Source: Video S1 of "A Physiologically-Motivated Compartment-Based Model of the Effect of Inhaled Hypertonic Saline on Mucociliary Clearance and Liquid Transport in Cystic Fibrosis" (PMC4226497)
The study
The authors build a mathematical model of how inhaled radiolabelled probes leave the lungs of people with and without cystic fibrosis (CF). Alongside it, they develop an imaging assay on cultured human bronchial epithelial (HBE) cells to measure what fraction of the surface has working cilia.

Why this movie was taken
It illustrates the raw input of that assay. It shows a fully differentiated non-CF HBE culture, derived from lungs removed at transplantation, in a single phase-contrast view at 10×. There is no fluorescent marker: beating cilia appear only as changes in grey level from one image to the next, and the assay averages this change for each pixel over a series of 10 images. No added liquid is mentioned for this culture; it is probably untreated, but the caption does not say so. The frame interval is not stated, and no clock or scale bar is visible. The bright round objects are not identified by the paper.

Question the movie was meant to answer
Where in the field is ciliary motion visible, and how does pixel intensity change over time in different parts of the field?

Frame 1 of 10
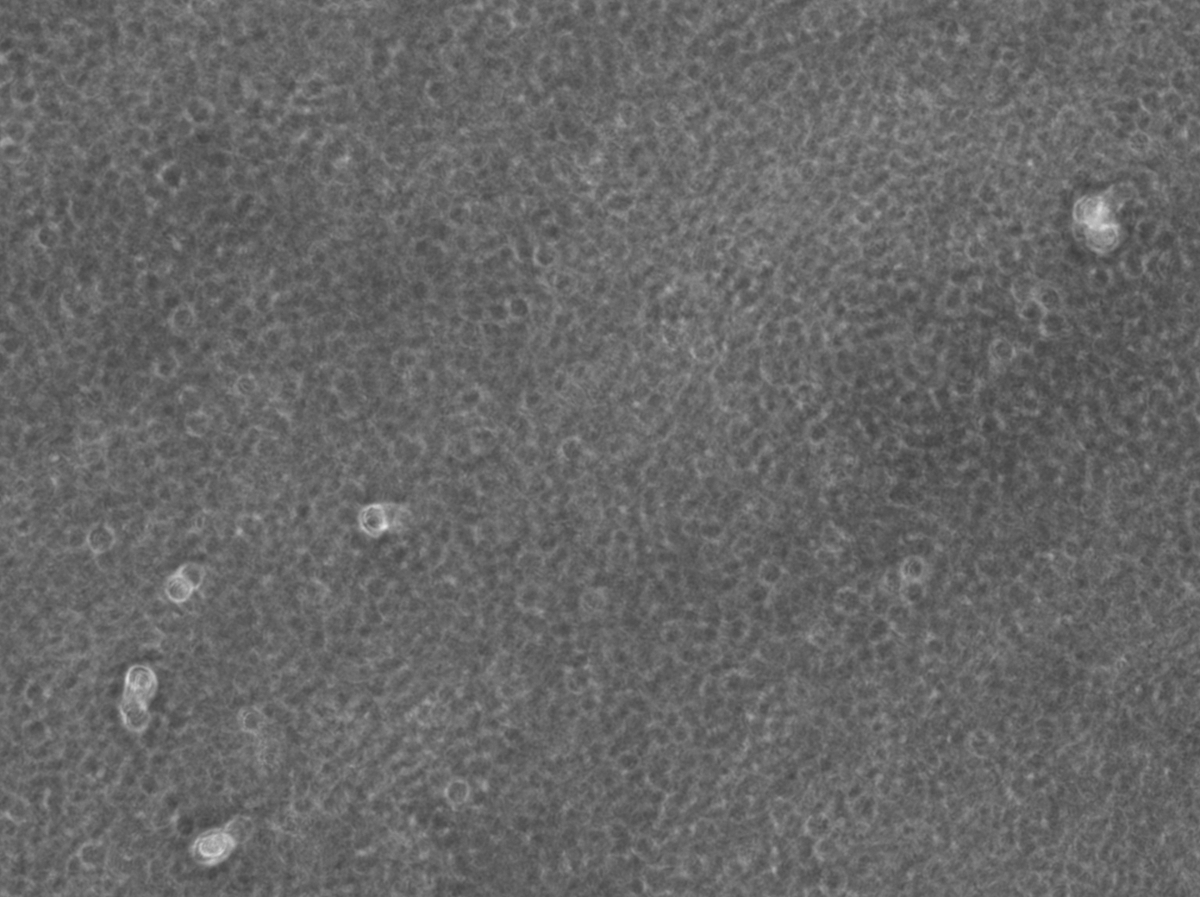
The culture is a human airway lining rebuilt from non-CF bronchial cells, a confluent sheet in which, in cultures like this, basal cells anchor the layer while ciliated and mucus-secreting cells face the surface. Each ciliated cell normally carries a couple of hundred cilia. Axonemal dyneins, burning ATP, slide the microtubule doublets past one another and bend each cilium roughly 5 to 15 times a second. The cilia beat in a thin liquid layer and push the overlying mucus; CFTR-dependent chloride and bicarbonate secretion, balanced against sodium absorption through ENaC, keeps that layer hydrated. In CF this hydration fails and clearance slows. The assay asks what fraction of the surface has working cilia, by finding where brightness keeps changing between images.

In this frame the epithelium looks intact: small, tightly packed rounded outlines form a continuous cobblestone with no gaps. Individual cilia are too fine to resolve at 10×, so a single image cannot separate ciliated from secretory cells, or beating from still ones. A few bright, round bodies, single or clumped, stand out from the sheet; they are probably shed or extruded cells, perhaps held in mucus. Whether they stay put or drift will hint at surface transport.

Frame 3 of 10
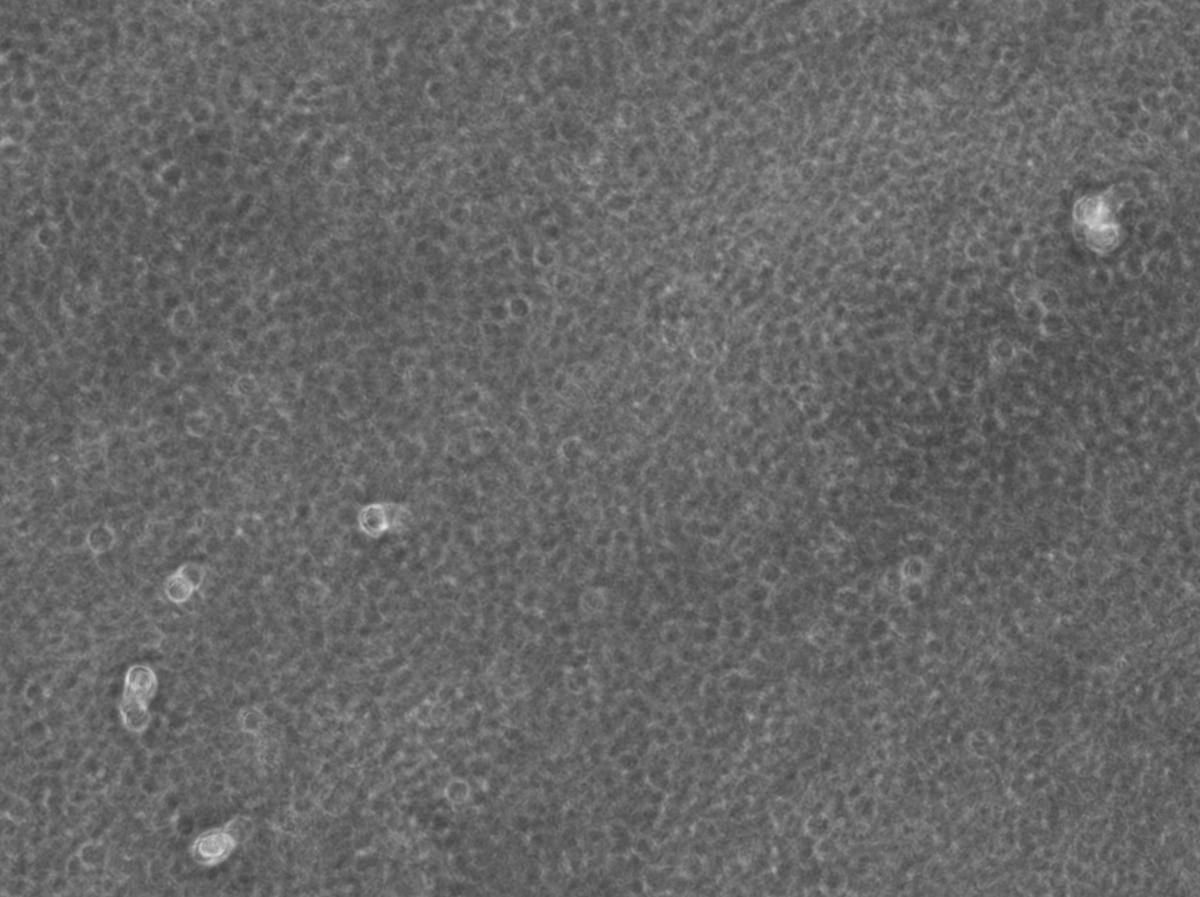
The epithelium holds still as a sheet, but material at its surface is probably already being turned by cilia. Over most of the culture the cobblestone outlines and every bright body, including the large clump, keep their positions and shapes. In a round zone just inward of the clump the fine texture has instead slipped counter-clockwise, by only about a fortieth of a cell width. A second zone on the far side of the culture slips the same way, and a third, at the edge nearest the single bright bodies, turns clockwise. Camera noise would not give opposite sides of a circle opposite directions.

Such slips are hard to see by eye, which is one reason an assay adds up changes across images. In other human bronchial cultures, cilia arranged around a centre drive circular flow of the surface fluid, and clockwise and counter-clockwise swirls can share one culture (PMC5799192). The bright bodies lie outside these zones, so their stillness does not argue against transport inside them.

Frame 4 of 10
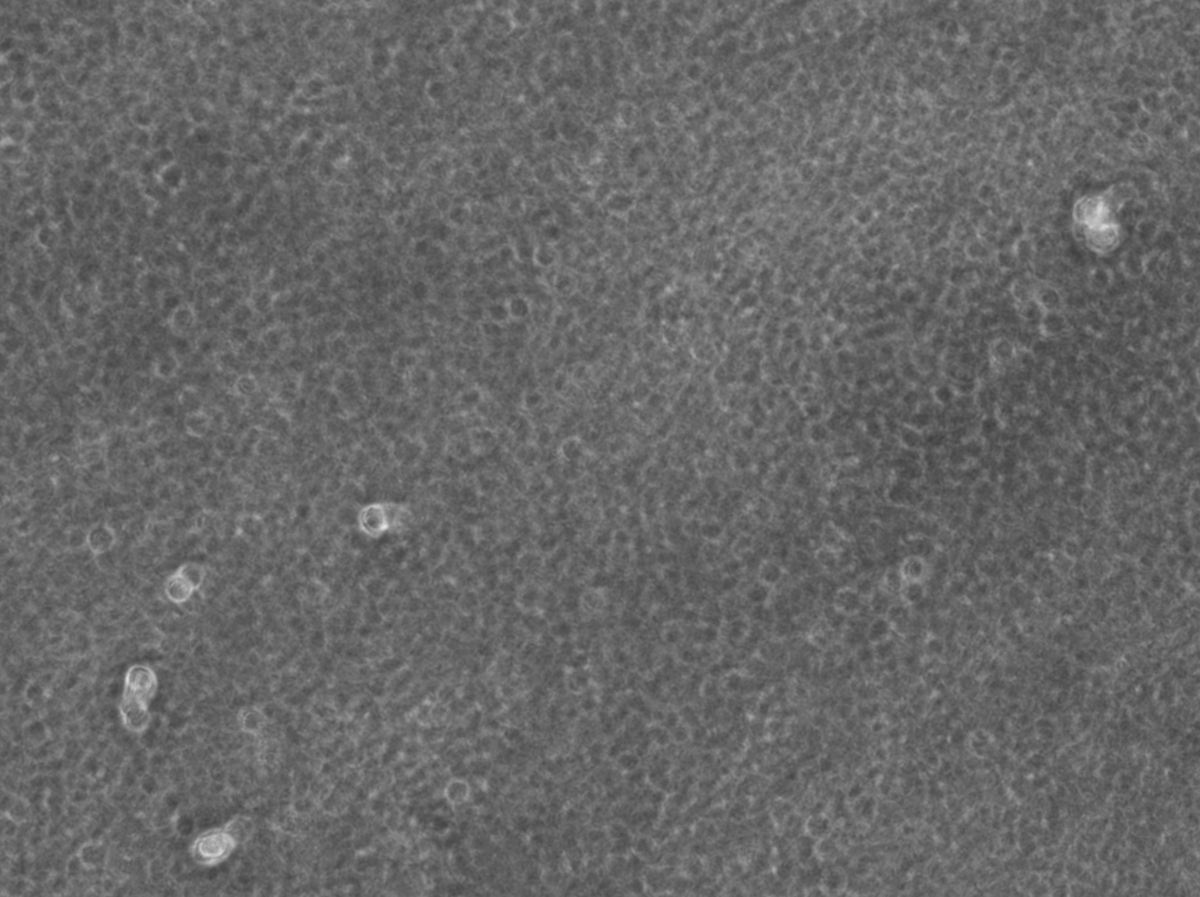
The surface material continues to swirl, and the swirl is now strong enough to redraw the grey pattern inward of and below the large clump. The drift is again counter-clockwise round a nearly still centre: texture below that centre moves toward the clump side, and texture on the clump side moves away from it. This shared circulation fits flow driven by cilia better than independent flicker of single cells. The clump and the group of rounded outlines beside it keep their places and edges, so neither stage drift nor refocusing explains it.

Some outlines sharpen while others blur, probably because the passing layer bends light differently over cells that stay anchored by their junctions. The far-side swirl and the swirl near the single bright bodies turn on in their own directions, and a fourth, cut by the field edge beyond the clump, slips counter-clockwise. Between the swirls the epithelium is almost constant. Those cells could be secretory, or ciliated without moving visible material. Without the frame interval, neither flow speed nor beat frequency can be read.

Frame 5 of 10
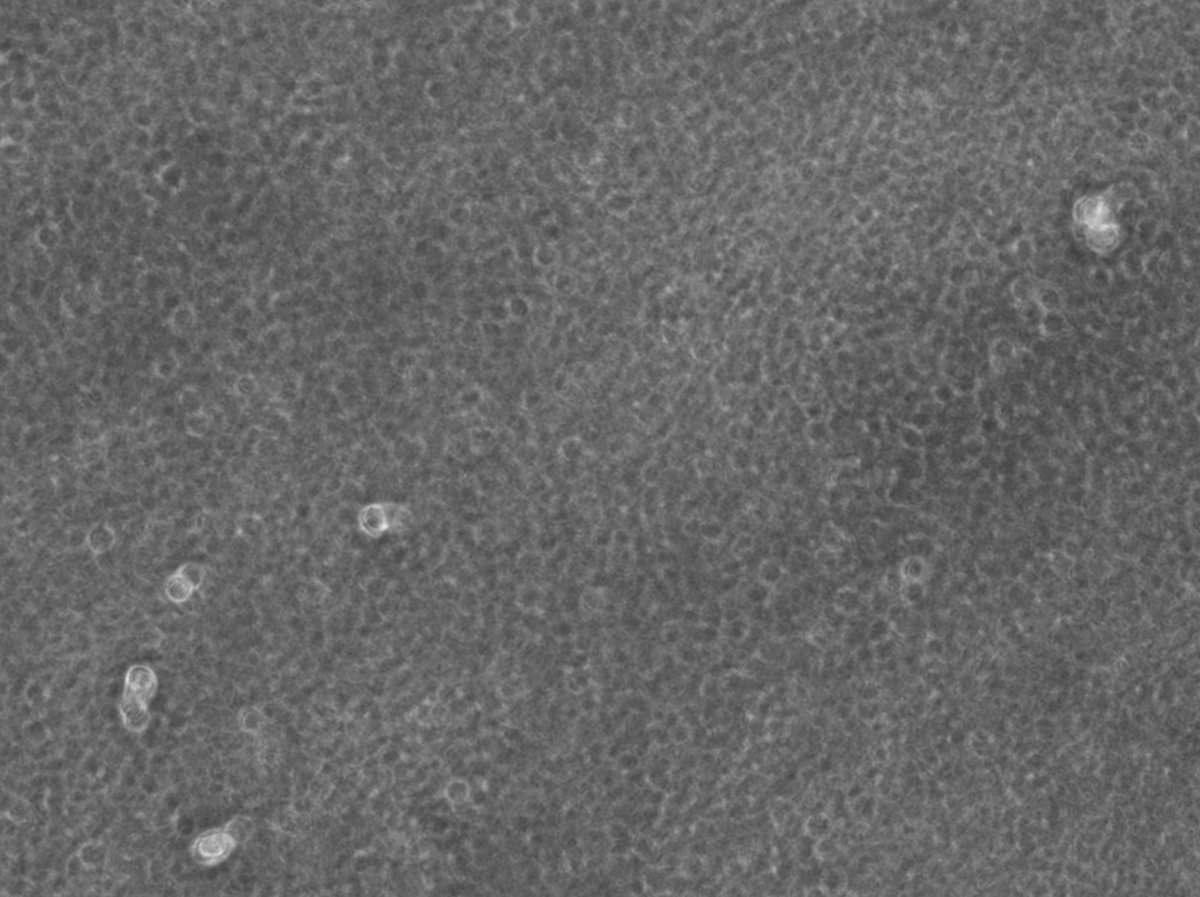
Circulation at the surface persists, so the change builds up in one direction instead of returning. Between and below the large clump, texture has again advanced counter-clockwise and the pattern now differs more from the start of the series than it did one image ago. A swinging cilium alone would bring the pattern back each beat. A steady turn points to material being carried, probably liquid or mucus pushed by many strokes. The swirl near the single bright bodies also advances, still clockwise.

Below the clump, some dark-centred outlines and short bright borders lie inside the swirl and creep with it while sharpening, so they are not good candidates for quiet, non-ciliated cells. The rounded outlines beside the clump do stay fixed at the swirl's margin. In airway epithelium, Notch signalling between neighbours steers some cells toward secretory fates while cells with low Notch activity become multiciliated; such a mosaic could set where flow starts and stops, but nothing here marks cell type.

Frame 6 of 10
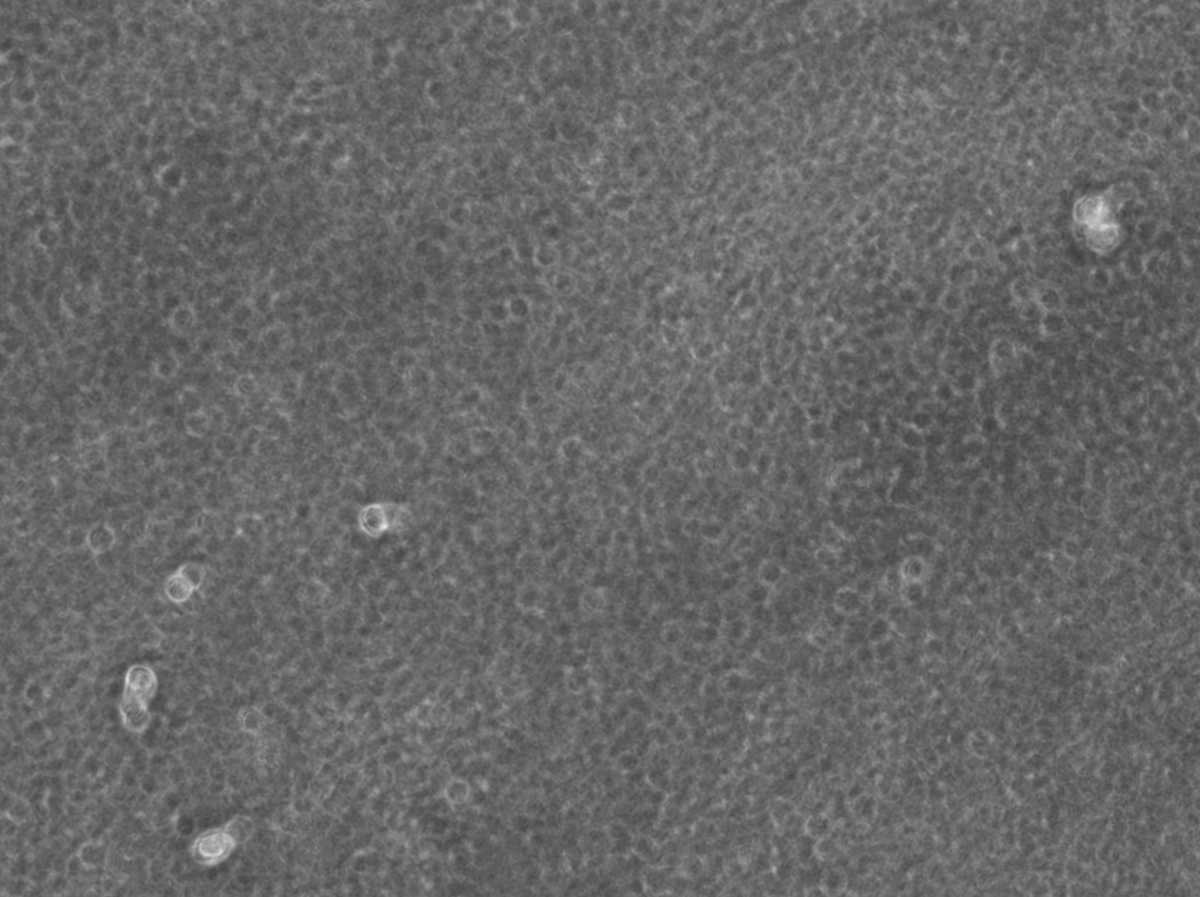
A moving surface layer is probably sliding over epithelial cells that stay in place. Between the clump and the middle of the culture several dark-centred outlines stand out where the texture was blurred and others have faded, while the texture in the same zone advances counter-clockwise again. Still outlines and drifting texture lie together there, as expected if mucus or liquid passes over an anchored sheet. If the cells themselves were swirling, all the outlines would travel with the texture. Mature bronchial layers are also normally stationary (PMC7542457).

The short bright borders below the clump creep along the swirl, so their persistence does not mark non-ciliated cells. No metachronal wave is resolved, and the common direction of drift is instead an indirect sign that strokes in this patch are aligned round a centre. The bright bodies remain in place, all of them outside the swirls.

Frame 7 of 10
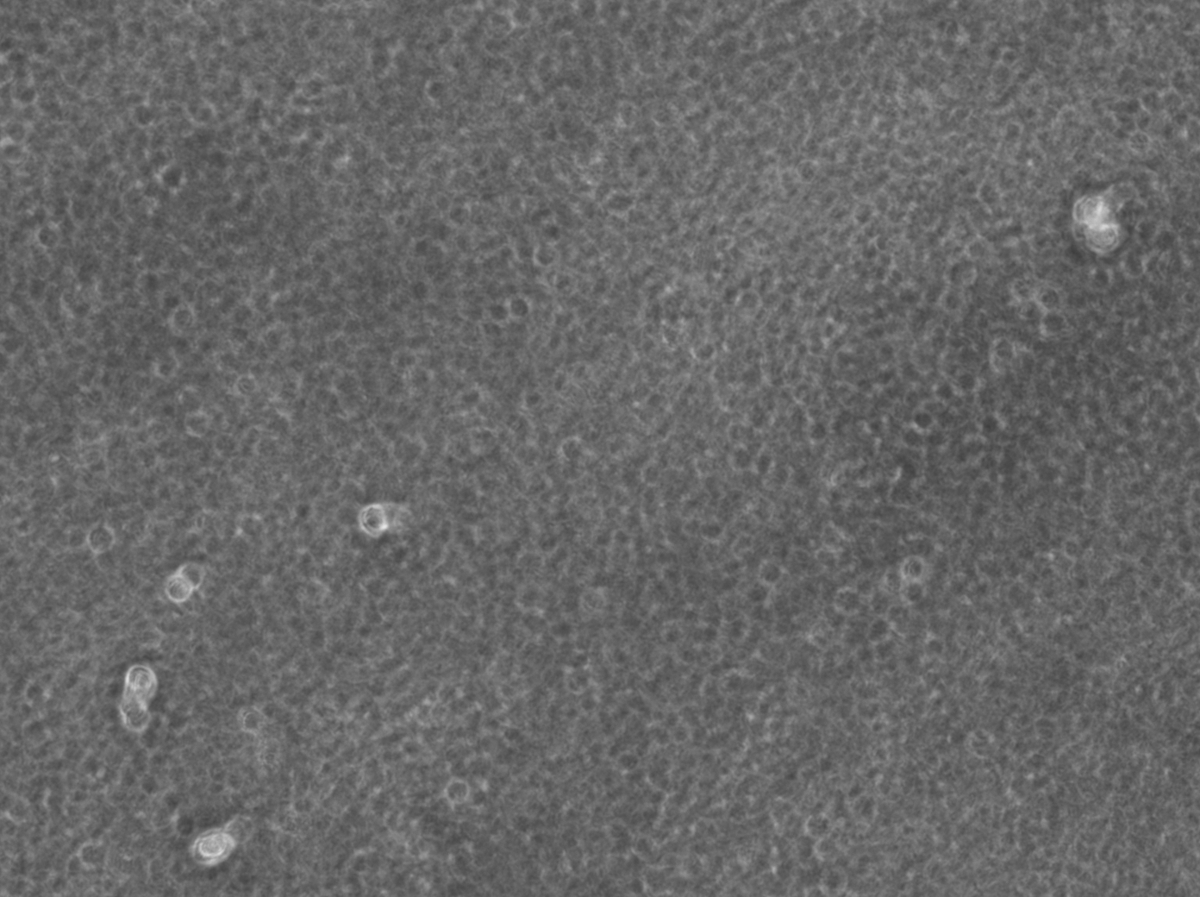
The swirl inward of the clump keeps turning, probably powered by cilia that are each anchored by a basal body in the cell's apical cytoskeleton, so surface material can travel while the cells do not. Between the clump and the middle of the sheet one rounded outline is now much clearer than before, while several nearby have softened, as the passing layer changes how each cell is seen. The rounded cells beside the clump keep their positions and main outlines.

One of the short borders well below the clump brightens, gains a darker patch beside it and edges along the swirl. Over the series so far it has moved about a quarter of a cell width, so it is probably carried material or an edge in the moving layer, not a fixed cell border.

The far-side swirl also turns counter-clockwise and the one near the single bright bodies clockwise. Neighbouring regions of the same culture therefore organise their flow independently, and material moves in circles instead of being carried away.

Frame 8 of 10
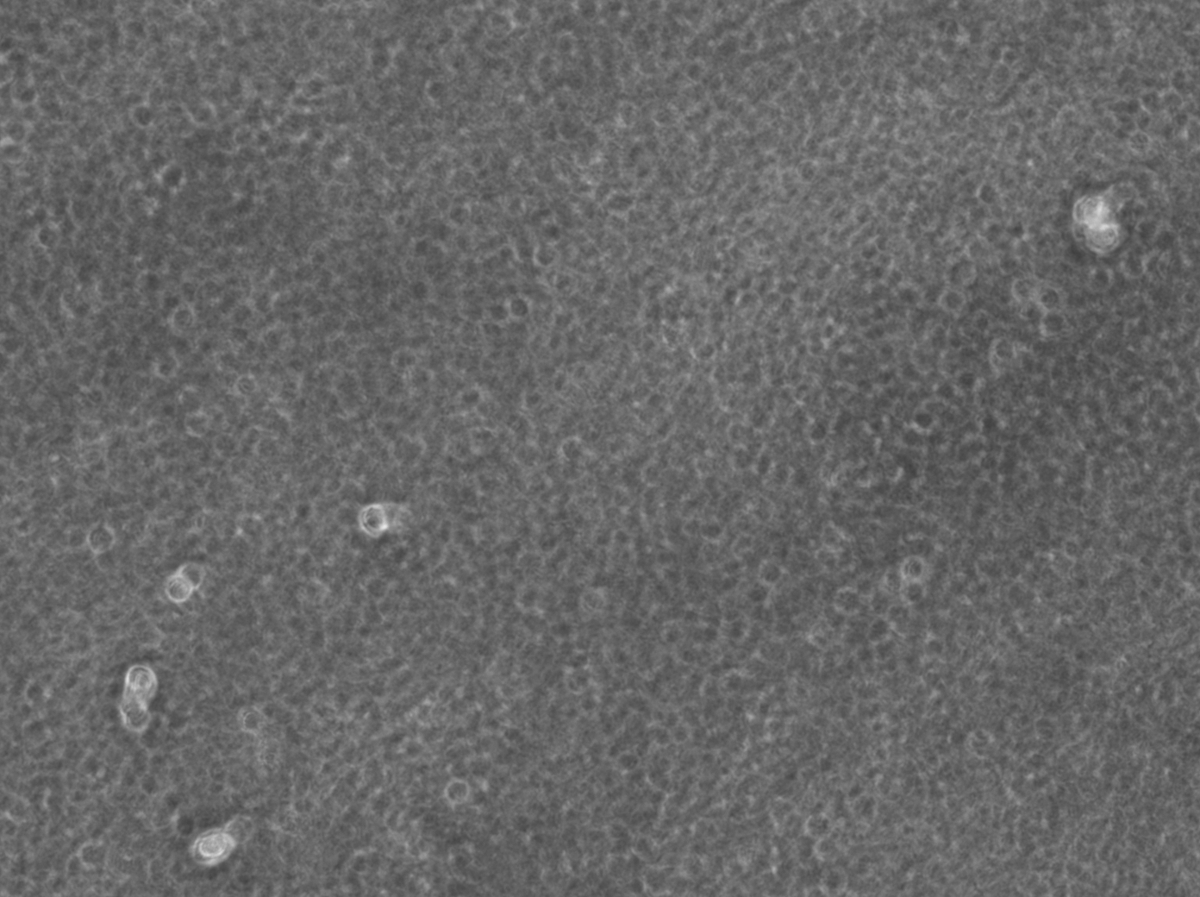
The swirl continues without turning back, which supports net transport at the surface over a resolved to-and-fro stroke. Just below and to the inner side of the clump, the outline that had sharpened at the last step softens, while the one beneath it becomes a clear ring. Both keep nearly the same place, although the upper one creeps slightly with the flow. A cell swelling or being shed would be unlikely to change so quickly; a patchy layer of mucus or liquid passing over the cells could veil one outline and unveil the next.

The short border below the clump is a little dimmer, with a weaker dark patch, and has edged farther along the swirl. Its brightness changes while its travel does not reverse, so the dimming need not report a stroke phase. Nearby, a dark-centred outline creeps the same way with its bright rim intact.

The bright bodies remain in place outside the swirls. They show that the sheet and focus are steady, but they cannot test transport within the turning zones.

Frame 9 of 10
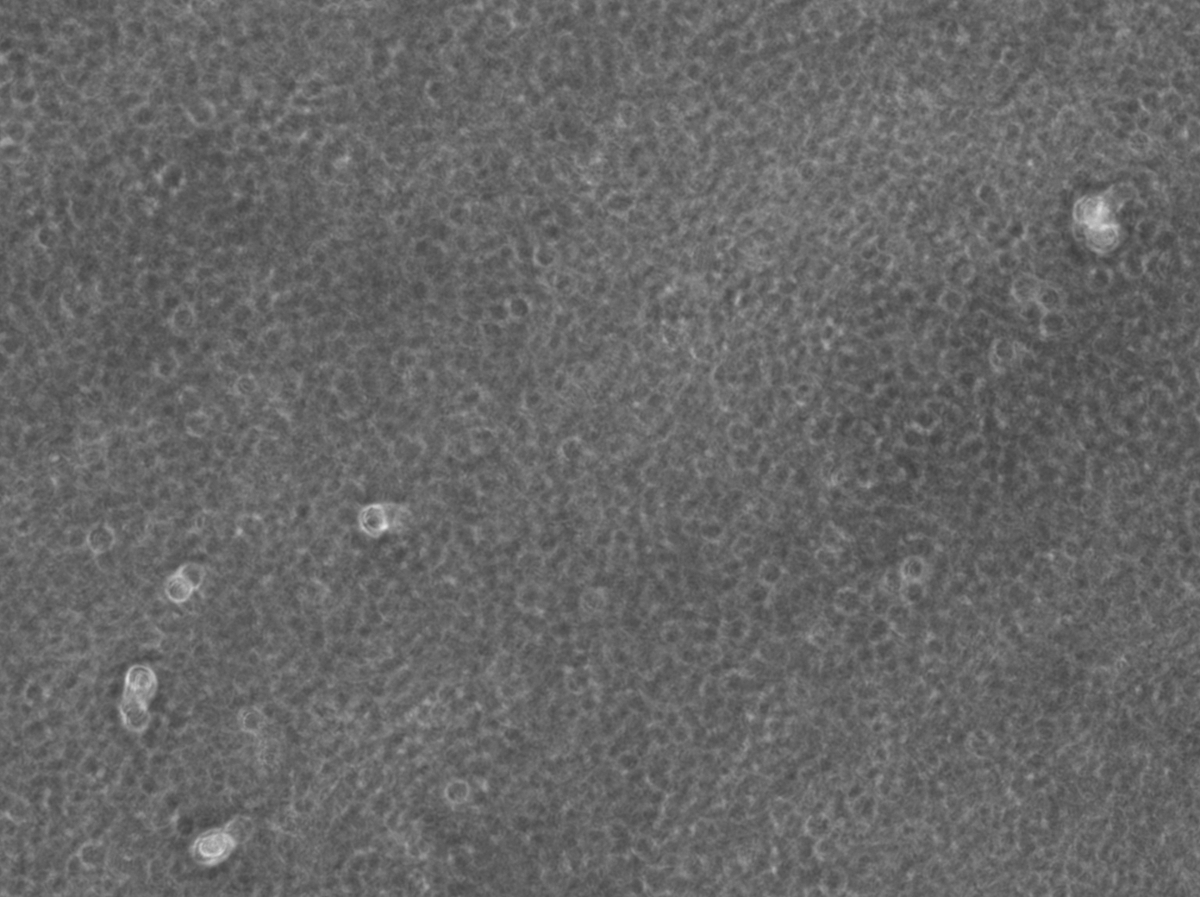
The surface layer keeps circulating, and the short bright borders well below the clump are probably part of it. The one that brightened and then dimmed is fainter again and still farther along the swirl, and its neighbour has faded too. An edge fixed in a cell body should stay put. A clump of mucus or an uneven liquid surface could both travel and change contrast as it passes over different cells. The dark-centred outline close by shows a more broken rim and also edges along with the flow.

The rounded cells beside the clump keep their places, so focus and stage have not shifted. The paired rings just inward of them lie inside the turning zone: the upper one creeps with the flow and the lower stays almost still. They are therefore not reliable markers of quiet surface. The mix of still and moving outlines again suggests material sliding over an anchored sheet.

The other swirls continue in their own directions, and the bright bodies outside them stay put.

